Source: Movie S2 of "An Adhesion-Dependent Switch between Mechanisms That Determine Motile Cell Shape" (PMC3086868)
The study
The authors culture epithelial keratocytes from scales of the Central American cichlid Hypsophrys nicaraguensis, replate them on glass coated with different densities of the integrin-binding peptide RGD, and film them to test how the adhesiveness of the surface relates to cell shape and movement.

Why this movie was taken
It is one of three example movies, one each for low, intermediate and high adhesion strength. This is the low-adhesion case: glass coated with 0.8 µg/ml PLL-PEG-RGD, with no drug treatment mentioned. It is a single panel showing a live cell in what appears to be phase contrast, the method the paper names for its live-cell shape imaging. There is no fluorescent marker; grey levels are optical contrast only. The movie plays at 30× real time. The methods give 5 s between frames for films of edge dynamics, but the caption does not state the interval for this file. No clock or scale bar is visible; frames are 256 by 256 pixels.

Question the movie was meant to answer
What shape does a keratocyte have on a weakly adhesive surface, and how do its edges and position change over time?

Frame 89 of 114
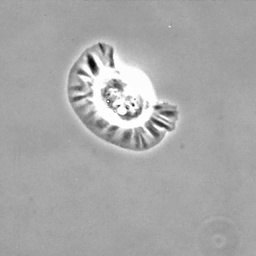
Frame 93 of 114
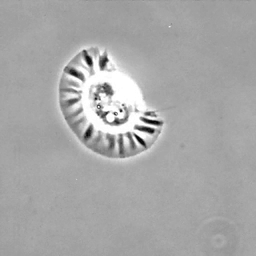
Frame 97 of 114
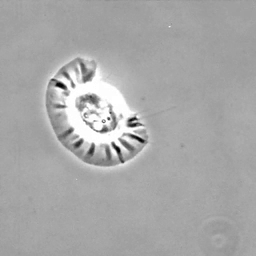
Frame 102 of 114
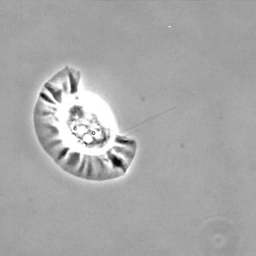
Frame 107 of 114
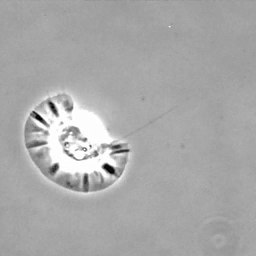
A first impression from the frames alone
Radial bands lag the cell, slip from front to flank and in places become the next rear corner. Seen: bands on the flanks stay nearly still on the glass while the body passes (earlier notes put flank bands at about one third of body speed and front bands at about two thirds). On the advancing wing by frame 97 and the retracting wing by frame 102, the next band forward becomes the new dark corner after the old tuft disappears. Inference: the bands may be folds riding in a lamellipodial actin network that slips only partly. The corner would then be the place where buckled network arrives and is cleared, rather than a fixed structure. Established: keratocyte actin is nearly stationary on the glass when grip is good. A different ratio at front and flank would map where the network slips. Alternative: the folds are a wave pattern moving independently of the actin.

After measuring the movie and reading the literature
Wrinkles drift back along a crawling skin cell
In one fish skin cell crawling on weakly sticky glass, dark ridges across its thin front sheet stay almost fixed sideways on the glass at the flanks while the cell moves past them, and about six in ten of the ridges that come to mark a rear corner had first been followed from further forward; ridges of this kind appear already to have been described as wrinkles of the actin sheet.

Two tests are missing or came out against the simple story. Actin speckles in the same cell cannot be had here. And in the intermediate-adhesion movie, where the source finds front actin nearly still on the glass, bands lag the cell by only 0.48, not the roughly 1 expected of pure passengers.

What is seen: a keratocyte on weakly adhesive glass carries about sixteen dark radial bands across its crescent. Unwrapped in the cell frame, they diverge from mid-front to both corners through the whole film; 113 of 118 off-midline tracks drift that way. In the glass frame, flank bands beyond 80 degrees move sideways at 0.14-0.16 of the cell's own sideways speed, against 0.4-0.5 at the shoulders. Synthetic bands were recovered within 0.03 in that range. The flank lag is firm; the gradient is less so, since shoulder values change with sampling depth and one texture control produced a one-sided false gradient. The reader's two thirds at the front is not supported: there the bands lie along the direction of travel.

Corner turnover is real for a part. Of 55 new corner-most bands, 32 had been tracked for at least five frames beforehand and 23 had moved at least 30 degrees. But only 22 of 42 flank bands and 7 of 33 front bands were followed the distance. Eighteen of 26 front losses have a new track nearby, so tracker breaks and true fading cannot be separated.

What is inferred: the bands are probably wrinkles or ribs of the actin sheet carried mainly with the network. The source's speckle maps show actin flowing inward, roughly along the bands, at low adhesion (Fig 7C). Sliding along a band does not shift it sideways, so bands can look fixed while the network slides. That defeats reading slip from band motion: mean actin flow is lowest at the front and highest on the rear flanks (Fig 7D), opposite to the band ranking, although one control cell in Fig 8B flows strongly all round. A pattern partly independent of the actin remains possible.

The low-adhesion part of S4 repeats the lag, k 0.79, CI 0.58-0.96. The high-adhesion cell lacks the array by eye only.

The source pictures the bands (Figs 1A, 2A, 3A) without describing their motion. A later paper on elastic wrinkling of keratocyte lamellipodia, known here only by its cited title and by memory, seems to cover the phenomenon. I rate it known; the corner handover, in one cell, is a small possible addition.

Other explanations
1. Pattern moving partly independently of the actin (wave, or wrinkles re-spacing themselves): 0.3. For: ratio 0.4-0.5 at shoulders; k only 0.48 at intermediate adhesion; front bands lost. Against: near-zero sideways speed on both flanks in the low-adhesion cell. Needs speckles to exclude.
2. Bands fixed to the cell body: under 0.02; co-moving controls give about 0, real values 0.48-0.79.
3. Artefact (duplicates, stage moves, aliasing, centroid jitter): under 0.05 for the flank lag; about 0.3 for the front-to-flank gradient, which varies with depth.
4. What the band is made of (membrane fold, filopodia-like bundle, buckled actin): phase contrast cannot tell; separate from the kinematics.

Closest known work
Nearest opened: PMC3086868 (source): same cell type and surface, inward actin flow measured, bands visible but unmeasured. PMC10449835 (passages opened): keratocyte lamellipodium thickness; no radial wrinkles in those passages; cites Lou et al. PMC7296148 (abstract passage): lateral drift of actin bundles with lamellipodial flow; same idea, different structure.
Nearest not opened: Lou SS et al. 2021 Biophys J, 'Elastic wrinkling of keratocyte lamellipodia driven by myosin-induced contractile stress'; title confirmed by the reference list of PMC10449835, not found open. From memory, a lead only: periodic wrinkles perpendicular to the edge, actin sheet buckled, moving laterally in the cell frame, dependent on myosin and adhesion.
Left as possibly new: ratio by position and corner handover, in one cell.

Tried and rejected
Frame-to-frame correlation alone: isotropic control gave a one-sided false gradient, so bands were tracked with synthetic controls. Contrast index across adhesion: no separation. Front band speed along travel: not measurable. Band ratio as slip map: rejected against Fig 7D. Depth series: shoulder values unstable. A check returned nothing and was rerun as a check. PMC8204387 was a wrong guess for Lou et al..

